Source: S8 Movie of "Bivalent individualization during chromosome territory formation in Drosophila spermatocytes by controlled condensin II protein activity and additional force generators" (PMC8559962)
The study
The authors film living spermatocytes of Drosophila melanogaster males, with fluorescent markers on centromeres, telomeres and satellite DNA near centromeres, to study how chromosomes are arranged in the nucleus before the first meiotic division. They compare controls with mutants and with drug treatments.

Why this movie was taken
It is a control (normal condensin II genes) early spermatocyte, from dissected testis cysts in culture at 25°C. Two TALE lights, fluorescent proteins that bind chosen DNA sequences, are expressed with bamP-GAL4-VP16. RedX (mCherry, shown magenta) binds the 359-bp satellite on chromosome X. Green2/3 (EGFP, green) binds the 1.686 satellite blocks on chromosomes 2 and 3. Both also give a weak diffuse signal throughout the nucleus. Single panel, spinning disc confocal, maximum intensity projection of 29 planes spaced 800 nm, one stack every 60 s; printed clock (min:sec) runs from 0:00 to 182:00. Scale bar 2 µm.

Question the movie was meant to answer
How do the number, shape and positions of the green and magenta signals, relative to each other and to the nuclear edge, behave over time?

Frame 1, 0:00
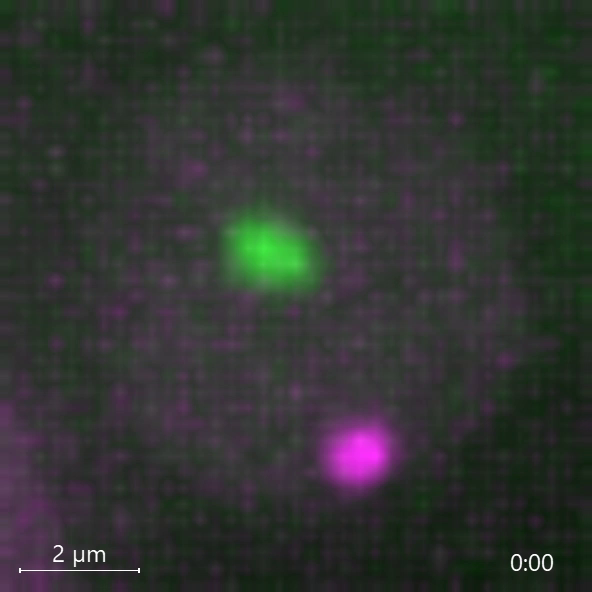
A *Drosophila* spermatocyte spends days in prophase sorting its genome before meiosis I. Males make no crossovers or synaptonemal complex, so homologs are kept together by other means, including a dedicated set of conjunction proteins. In other studies, heterochromatin from different chromosomes starts out clustered, then each homolog pair moves into its own territory against the nuclear envelope, a process that needs condensin II. This control asks how satellite blocks behave in an early, normal nucleus. Green2/3 marks homologous blocks on both chromosomes 2 and both chromosomes 3, so it could form several foci, whereas RedX marks only the single X.

At the start, the autosomal blocks lie together as one elongated Green2/3 mass about 1.6 µm long with slightly uneven brightness. This suggests that chromosomes 2 and 3 are still associated, homologs and non-homologs alike, although the projection could merge blocks stacked in depth. The X satellite is a compact, round focus about 1 µm across, some 3.7 µm away in projection, so it is not part of the autosomal cluster. Judging by the faint nucleoplasmic haze of unbound TALE lights, the X lies near the nuclear rim. The autosomal mass appears more interior, but it could be touching the envelope above or below.

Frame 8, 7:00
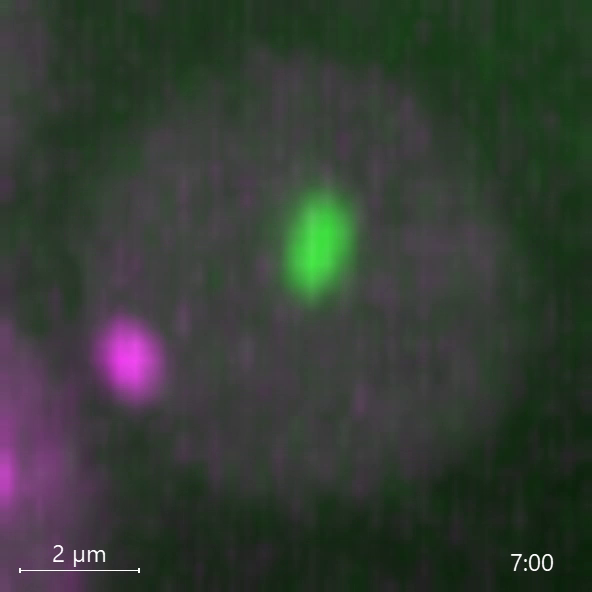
The nucleus, or at least its chromosomes as a set, is probably turning. After almost no movement in the first minute, the X satellite travels in one direction around the nuclear rim, ending about 4 µm from its start, at roughly 0.5 to 1.3 µm per minute. The autosomal cluster shifts less than 1 µm because it lies closer to the centre in projection, but its long axis swings the same way. Both turn by very roughly 70–80°, and their separation, after rising modestly, is again about 3.7 µm, as expected for near-rigid rotation rather than two loci wandering independently.

Persistent turning is unlikely to be simple diffusion. In Drosophila female germ cells, dynein and microtubules rotate nuclei through envelope-spanning linkers; something similar might act here, although rolling of the whole cell could look the same. The X stays at the rim, consistent with envelope attachment, and chromosomes 2 and 3 remain clustered, so no territory separation is visible yet.

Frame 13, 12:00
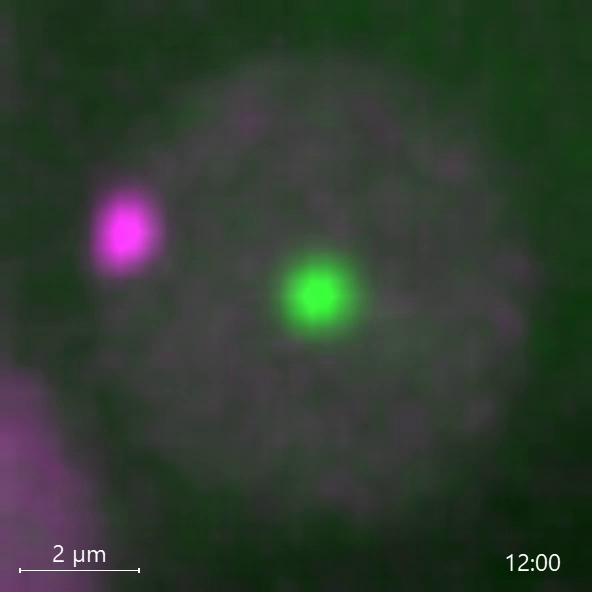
The chromosome set is still turning, in fits and starts. The line joining the autosomal cluster to the X satellite swings by about 50°, with pauses near 9:00 and 11:00 and the largest step, about 25°, in the last minute. The X satellite stays compact at the nuclear rim, about 2 µm further along it, and its projected distance from the autosomes falls only slightly, to 3.4 µm.

Green2/3 changes from an elongated mass to a nearly round focus about 1.3 µm across, mostly by 8:00, and drifts about 0.9 µm to the projected centre of the nucleus. Probably the cluster has tilted so that we view it end-on, which means the nucleus turns in depth as well as in the plane; true compaction could look the same. A central position in projection could still be the envelope above or below. Chromosomes 2 and 3 remain together, with no resolvable separation.

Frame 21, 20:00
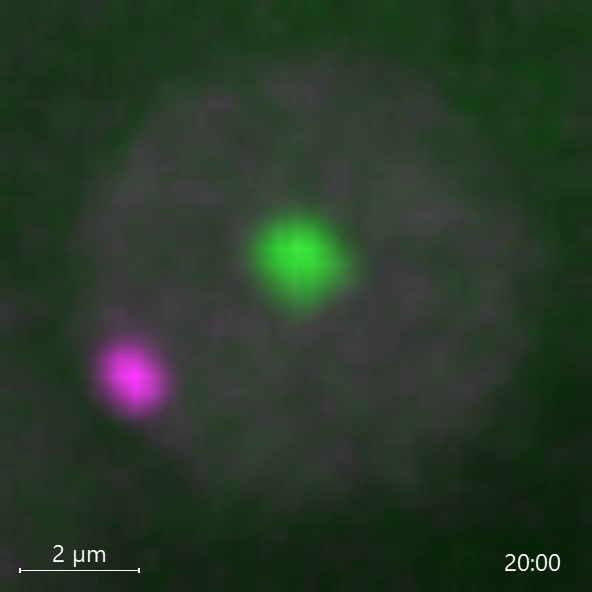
The chromosome set now swings back and forth before making one large turn, so the "persistent" one-way turning I described at 7:00 does not hold. The line from the autosomal cluster to the X satellite turns about 10° by 13:00, swings back some 25° by 16:00, reverses again, then jumps about 50° in the final minute. That jump carries the X roughly 2.6 µm, the largest step so far.

The separation varies between about 2.8 and 3.8 µm but ends where it began, near 3.4 µm, and the X stays at or near the rim. This fits rotation partly in depth, probably driven by intermittent cytoskeletal pulling. A neighbouring cell also slides out of view, so rolling of the whole cell remains possible.

The autosomal Green2/3 cluster broadens to a wider, angular mass, favouring a changed viewing angle over lasting compaction at 8:00. Slight loosening is possible, though motion during the stack could also blur it. Chromosomes 2 and 3 do not visibly separate.

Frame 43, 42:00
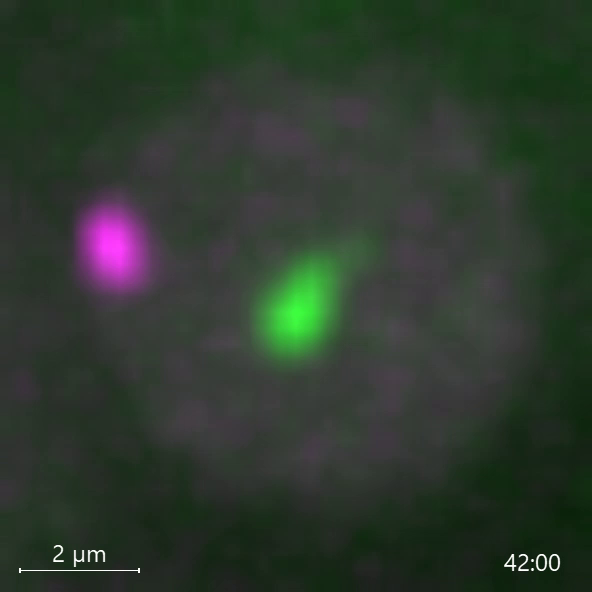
The autosomal cluster is reshaped without splitting, and by 42:00 it may be under tension. Its broad, angular outline persists at 24:00 but gives way to a compact oval or round focus from 27:00 to 38:00, so the possible loosening at 20:00 was not the start of progressive separation. From 39:00 the Green2/3 mass tapers into a drop, and a faint tail, strongest at 41:00, stretches the signal to about 2.5 µm. The dim tail probably contains little satellite DNA, perhaps drawn out as chromosome arms or envelope attachments pull in different directions. Its presence in successive stacks argues against motion smear, but rotation could instead have exposed a strand that was hidden behind the mass.

The chromosome set still turns irregularly: the autosome–X line swings about 45° by 31:00, returns some 15–20° by 38:00, then advances about 25°. RedX remains one focus. It is mostly at or near the rim but lies a little inside it from 31:00 to 34:00, when its projected distance from the autosomes dips to about 2.5 µm, and it is back at the rim, 3.4 µm away, by 36:00. A small tilt in depth would explain this, and the X moves around the nucleus without joining the autosomal cluster.

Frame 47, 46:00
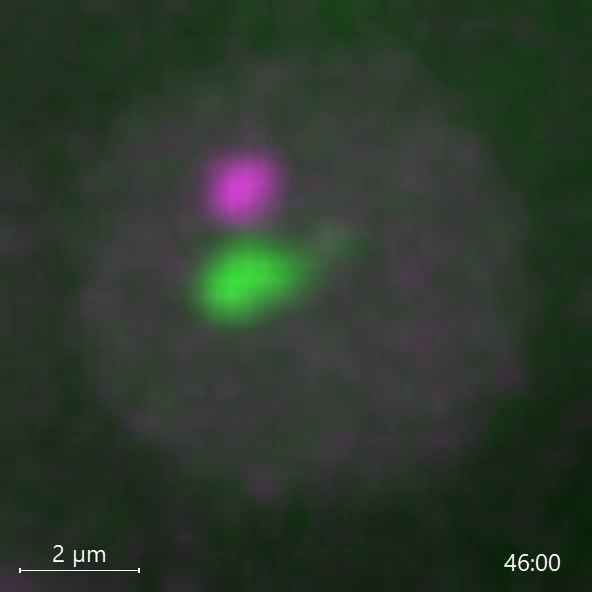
The chromosome set turns again, then probably tips in depth, carrying the X satellite from the nuclear edge onto the upper or lower face of the envelope. The autosome–X line swings about 70° in one direction, over half of it in the first minute, while RedX hugs the rim until 45:00. In the last minute RedX jumps about 1.2 µm inward in projection and dims, and its distance from the autosomal cluster halves, from 3.0 to 1.5 µm. Rotation in depth would foreshorten that distance. A true approach, with the X leaving the envelope, is possible; re-separation would argue against lasting association.

The faint Green2/3 tail persists as a real extension of the cluster. It turns the same way as the main mass and at 45:00 looks like a small separate spot about 1.9 µm from it, perhaps a minor satellite portion joined by a dim strand. Most autosomal satellite DNA remains in one cluster.

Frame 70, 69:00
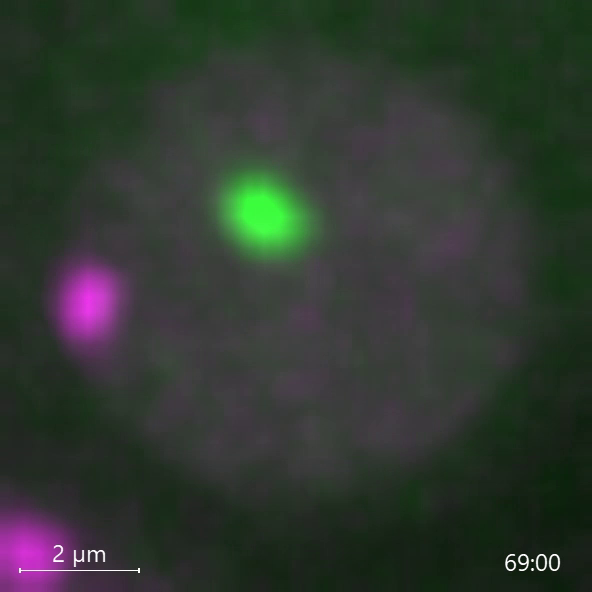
The X satellite crosses the projected face of the nucleus, doubles back and returns to the rim, so its closeness to the autosomes at 46:00 was most likely an effect of viewing angle rather than lasting association. RedX overlaps the edge of the Green2/3 cluster at 49:00 and lies on its far side, about 2 µm away, by 51:00. The turning then reverses: RedX overlaps the cluster again at 54:00, at about 0.7 µm in projection, passes back around it and reaches the nuclear edge at 58:00, 3.3 µm away. This fits an X held against the envelope and carried over the upper or lower face by rocking in depth; brief contact cannot be excluded.

Turning then slows: from 58:00 RedX shifts only modestly along the rim. Its signal there is oval, elongated along the nuclear edge, perhaps because the satellite is flattened against the envelope. The autosomal cluster is triangular at 55:00–57:00 and tapers again at 61:00, then becomes a compact oval without the faint tail, which has retracted or is hidden by the viewing angle. Chromosomes 2 and 3 still show no lasting separation. The second RedX signal appearing outside this nucleus probably belongs to a neighbouring cell.

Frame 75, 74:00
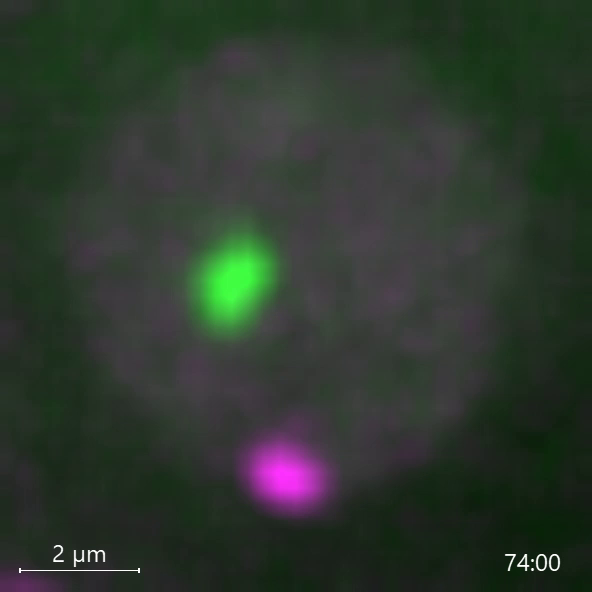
The chromosome set makes its clearest near-rigid turn so far, this time mostly in the plane of view. It barely moves until 70:00, then the autosome–X line swings about 80° in one direction by 74:00, nearly stalling around 72:00 and turning fastest, by more than 30°, in the next minute. RedX travels about 4.4 µm along the nuclear rim while staying 3.2–3.4 µm from the autosomes, and the oval Green2/3 cluster rotates by a similar angle in the same direction.

RedX also remains elongated along the local edge as it moves, and was oval while almost still. This strengthens the idea that the X satellite is held, perhaps flattened, against the envelope rather than smeared by motion.

The starts and stalls again suggest intermittent cytoskeletal force, though whole-cell rolling could look the same. The neighbour's RedX shifts one way and then back, arguing against rotation of the whole field. Chromosomes 2 and 3 stay clustered, with no territory separation.

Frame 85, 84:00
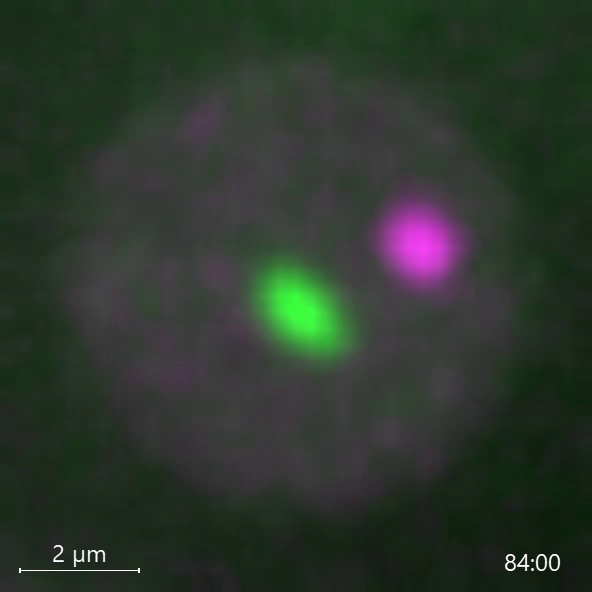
The chromosome set makes its largest swing yet, then partly reverses. It pauses until 76:00, after which the autosome-X line turns the same way as before by about 130° in six minutes, with bursts near 77:00 and 82:00, and swings back by nearly 30° by 84:00. The pauses and reversal again suggest intermittent pulling, although cell rolling is not excluded.

This turn is not purely in the plane. RedX follows the rim until 79:00, then moves well inside the nuclear outline, and its distance from the autosomes falls from about 3.1 to 2.1 µm by 81:00, rises to 2.6 µm, and dips to about 1.8 µm at 83:00 before reaching 2.3 µm. The Green2/3 axis turns less, by roughly 80°, as rotation in depth could produce.

RedX becomes rounder as it leaves the projected rim, as expected if a satellite flattened on the envelope is now seen more face-on; detachment from the envelope would also permit rounding. Chromosomes 2 and 3 remain one elongated cluster, distinct from the X.

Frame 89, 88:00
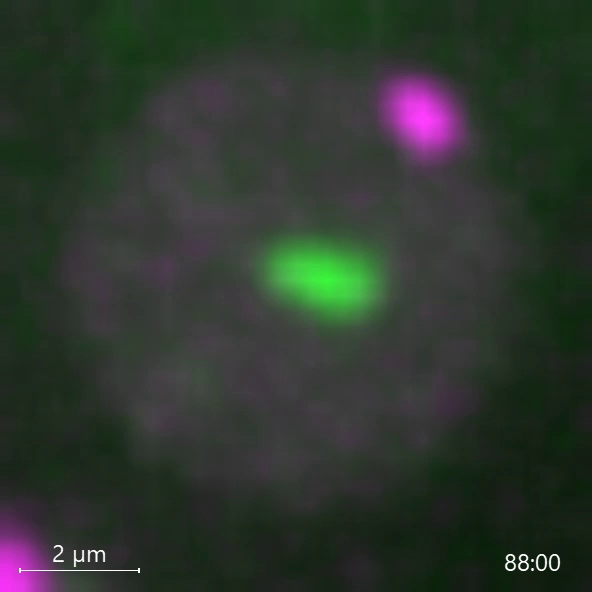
The chromosome set drops the brief reversal seen before 84:00 and resumes its earlier direction of turning, while tipping in depth so that the X satellite returns to the projected nuclear rim. The autosome-X line swings about 40° forward by 87:00, then backs up roughly 10° in the last minute. The short reversal therefore did not become a new sense of rotation, which fits a changeable push or pull on the nucleus. RedX moves outward step by step, and its distance from the autosomes rises from about 2.3 to 3.3 µm, ending near 3.2 µm, which is again the value seen when the X lies at the edge.

RedX stays fairly round until 86:00 but becomes oval along the nuclear edge at 87:00 and 88:00. Its earlier rounding was therefore probably a face-on view of a satellite still flattened on the envelope, making detachment less likely.

The Green2/3 axis turns about 30–35° the same way, roughly keeping pace with the X. By 88:00 the cluster looks slightly longer and less even, perhaps because the view exposes its component blocks, but chromosomes 2 and 3 show no gap between them.

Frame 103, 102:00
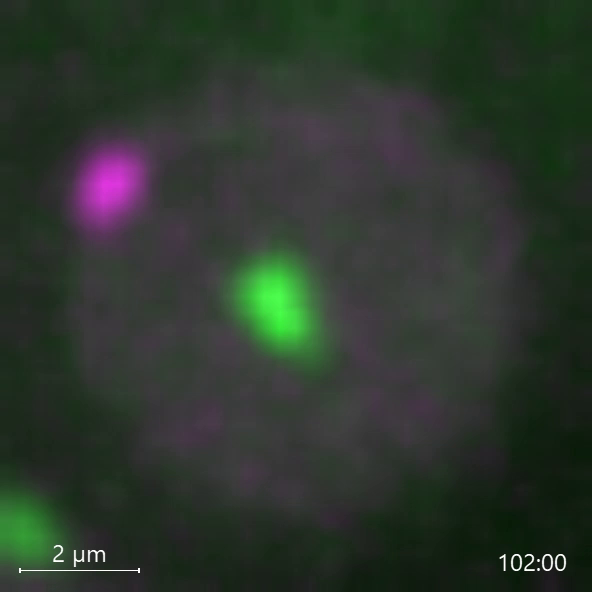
The chromosome set again tips in depth and carries the X satellite across the projected nuclear face, from one side of the rim to the other. The autosome-X line swings about 100° by 95:00, some 70° of it in the last two minutes, then backs up roughly 30° by 100:00 before a small forward turn. RedX comes within about 1.9 µm of the autosomes at 95:00, then recovers to about 3.5 µm, which again argues against lasting association. RedX stays somewhat oval while inside the outline, so the face-on explanation for its earlier rounding is less secure.

The autosomal cluster lengthens to about 2.8 µm by 97:00, becoming dimmer, bent and weakly two-lobed, then looks compact again by 100:00. Its satellite blocks may be linked end to end and seen side-on during the turn, or briefly stretched by pulling on chromosome arms. The lobes could be chromosomes 2 and 3, but one marker labels both. Their connection persists, so lasting territory separation is still not visible.

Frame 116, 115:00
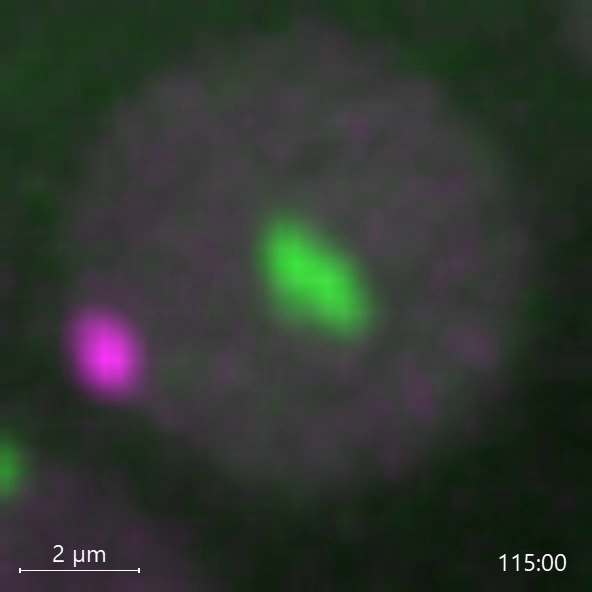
The chromosome set pauses, turns mostly in the plane of view, then partly reverses. The autosome-X line hardly moves until 108:00, swings about 70° by 113:00 as RedX travels along the nuclear rim, then returns some 15° by 115:00. The Green2/3 axis swings and reverses the same way, and the separation stays near 3.3-3.8 µm, so the turn looks close to rigid. This again fits intermittent pulling, with cell rolling still possible.

The pause was not complete stillness. Between 102:00 and 104:00 the autosomal cluster reorients by roughly 45° while the X stays put, either because the nucleus rolls about an axis through the X or because the cluster flexes independently.

The cluster varies from bent to rod-like to tapered. Its taper persists from 108:00 to 113:00 and turns with the main mass, suggesting a real extension of satellite DNA rather than blur. At 115:00 chromosomes 2 and 3 remain in one continuous bar about 2.3 µm long, without territory separation.

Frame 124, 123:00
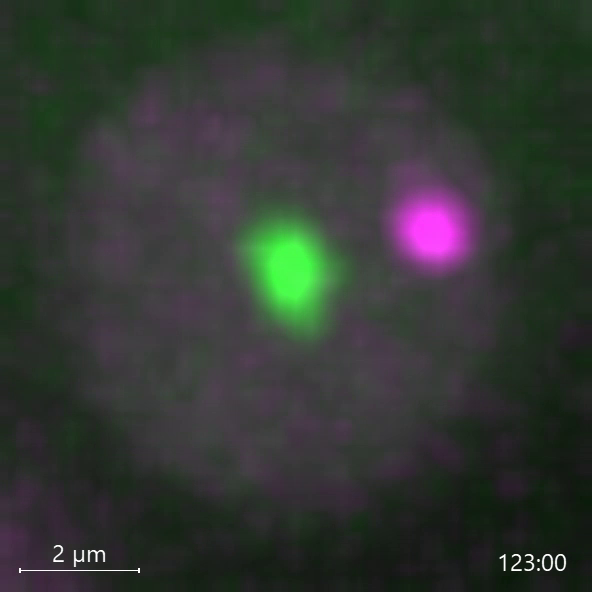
The chromosome set rolls in depth and carries the X satellite over the projected nuclear face again. RedX leaves the rim after 116:00, partly overlaps the autosomes at 120:00 (about 0.9 µm), and by 123:00 lies near the far side of the nucleus, 2.5 µm from them, after slowing in the last minute. Re-separation again suggests line-of-sight overlap, though brief contact is possible. RedX is oval until 119:00 and round by 122:00, loosely consistent with a flattened satellite tilting toward face-on.

Green2/3 shortens from a bar to a compact focus by 119:00, then looks drop-shaped. Its taper points away from the X at 122:00, so it is unlikely to be a tether between them.

The autosomal cluster stays within about 0.7 µm of the projected nuclear centre throughout. An envelope-bound cluster should have been swept sideways by such a roll, so chromosomes 2 and 3 probably hold their clustered satellites inside the nucleus, contrary to the envelope position I left open earlier. Independent X sliding could mimic this. No territory separation is visible.

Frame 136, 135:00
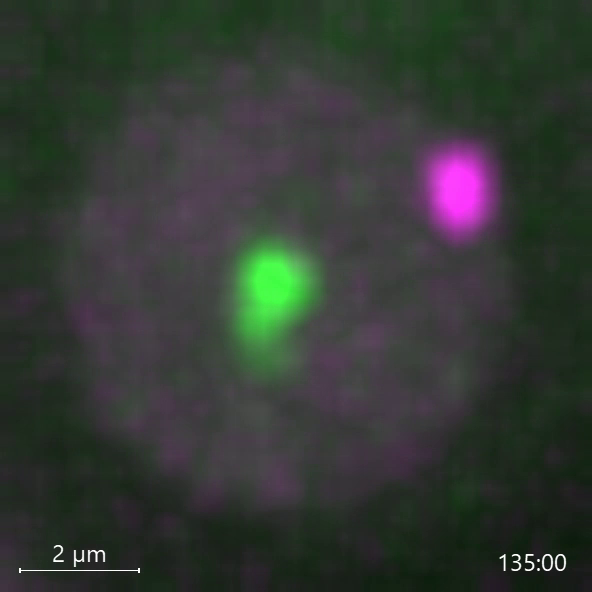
The chromosome set rocks rather than completing another turn. It first continues tipping in depth, bringing the X satellite inward from 2.5 to about 1.6 µm from the autosomes by 129:00. It then reverses: the line between them swings back by nearly 30° in the next minute with no change in distance, RedX jumps about 1 µm outward between 130:00 and 131:00, and by 135:00 it is at the nuclear rim, about 3.5 µm away. In all, the autosome-X line swings some 25–30° one way and about 40° back. This again fits changing cytoskeletal pulls, and the approach again leads to no association.

The Green2/3 cluster stays near the projected nuclear centre, supporting an interior position. It is angular at 127:00, nearly round at 129:00, drawn out into a short taper beside the X at 130:00, and round again at 131:00–132:00. It then extends a dim tail, reaching about 2.5 µm by 135:00. This tail points away from the X, whereas the tapers at 127:00 and 130:00 pointed partly toward it, so the cluster may flex, although depth rotation could contribute. Chromosomes 2 and 3 remain connected.

RedX is elongated at 129:00 despite lying well inside the outline, further weakening my claim that its roundness simply reflects a face-on view.

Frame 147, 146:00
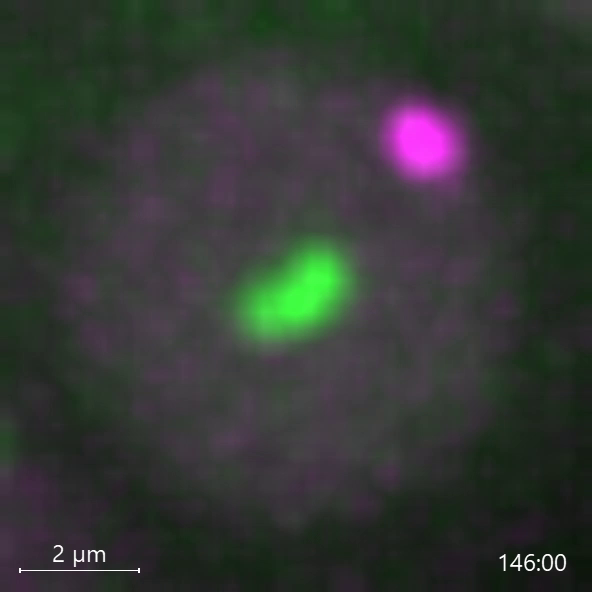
The autosomal satellite cluster opens into a forked shape and folds back into a single bar, showing that it is a chain of linked blocks rather than one solid mass. The tailed Green2/3 mass gains a second arm by 139:00. By 142:00 two arms of similar brightness meet at a brighter hub facing the X, then they merge into a bar by 144:00 and a curved, more even rod about 2 µm long by 146:00. Hub and arms may be blocks of chromosomes 2 and 3 with homologs partly unpaired, but one marker cannot assign them. The arms also suggest the "tail" can hold more satellite DNA than I assumed at 42:00.

Meanwhile the autosome-X line only rocks, about 10° one way by 140:00 and 30° back, with RedX at the rim and 3.3–3.7 µm away. Such modest turning poorly explains the fork closing, so the cluster probably flexes internally, although rolling about an axis near the X could contribute. Chromosomes 2 and 3 remain connected.

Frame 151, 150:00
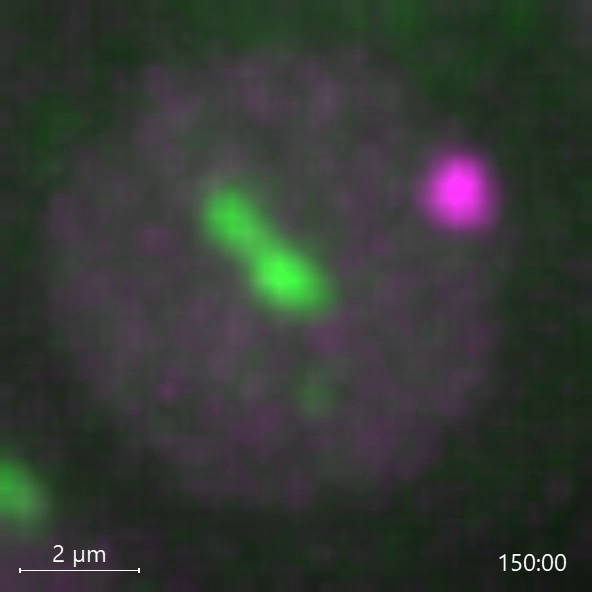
The autosomal satellite cluster resolves into two linked blocks, the clearest sign so far that its parts are loosening. Green2/3 is compact at 147:00, then forms two unequal lobes whose centres lie about 1.0, 1.3 and 1.5 µm apart at successive minutes, with a narrow, dimmer bridge by 149:00. The lobes could be the chromosome 2 and chromosome 3 satellites, or partly unpaired homologs. A bridged, lobed form appeared near 97:00 and then closed, so this may not last.

A faint third Green2/3 spot, possible at 148:00 and clearest at 150:00, lies about 2 µm from the brighter lobe, resembling the minor spot at 45:00. It may be a small block drawn away from the main chain.

The autosome–X line swings about 20° one way, then accelerates back by about 55°, with the dumbbell turning the same way. RedX stays near the rim, 2.9–3.4 µm away. Rotation in depth could lengthen the cluster's projection, but probably not create the neck.

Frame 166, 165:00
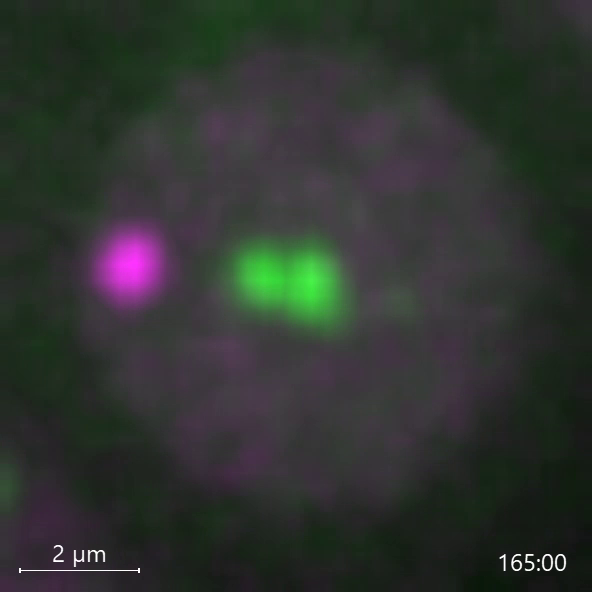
The two linked autosomal blocks persist for the whole interval, so the looseness at 150:00 was not a fleeting shape like that near 97:00. The Green2/3 lobes stay distinct, with centres about 1.2–1.6 µm apart until 162:00 and then 0.9 µm by 165:00, where a dim notch still divides them. They may be the chromosome 2 and 3 satellites; they remain adjacent, so territory separation is not established.

The faint third Green2/3 spot reappears repeatedly about 1–1.6 µm from the same, larger lobe, supporting a real minor block linked to it.

The X changes little until 158:00, then RedX sweeps across the projected nucleus, overlapping the autosomes at 162:00 before reaching near the opposite rim, 2.7 µm away. Another roll in depth would explain this, and foreshortening could bring the lobes closer. However, their axis barely tilts in the plane after 160:00 and they keep their order, so part of the motion may be X sliding along the envelope or cluster flexing.

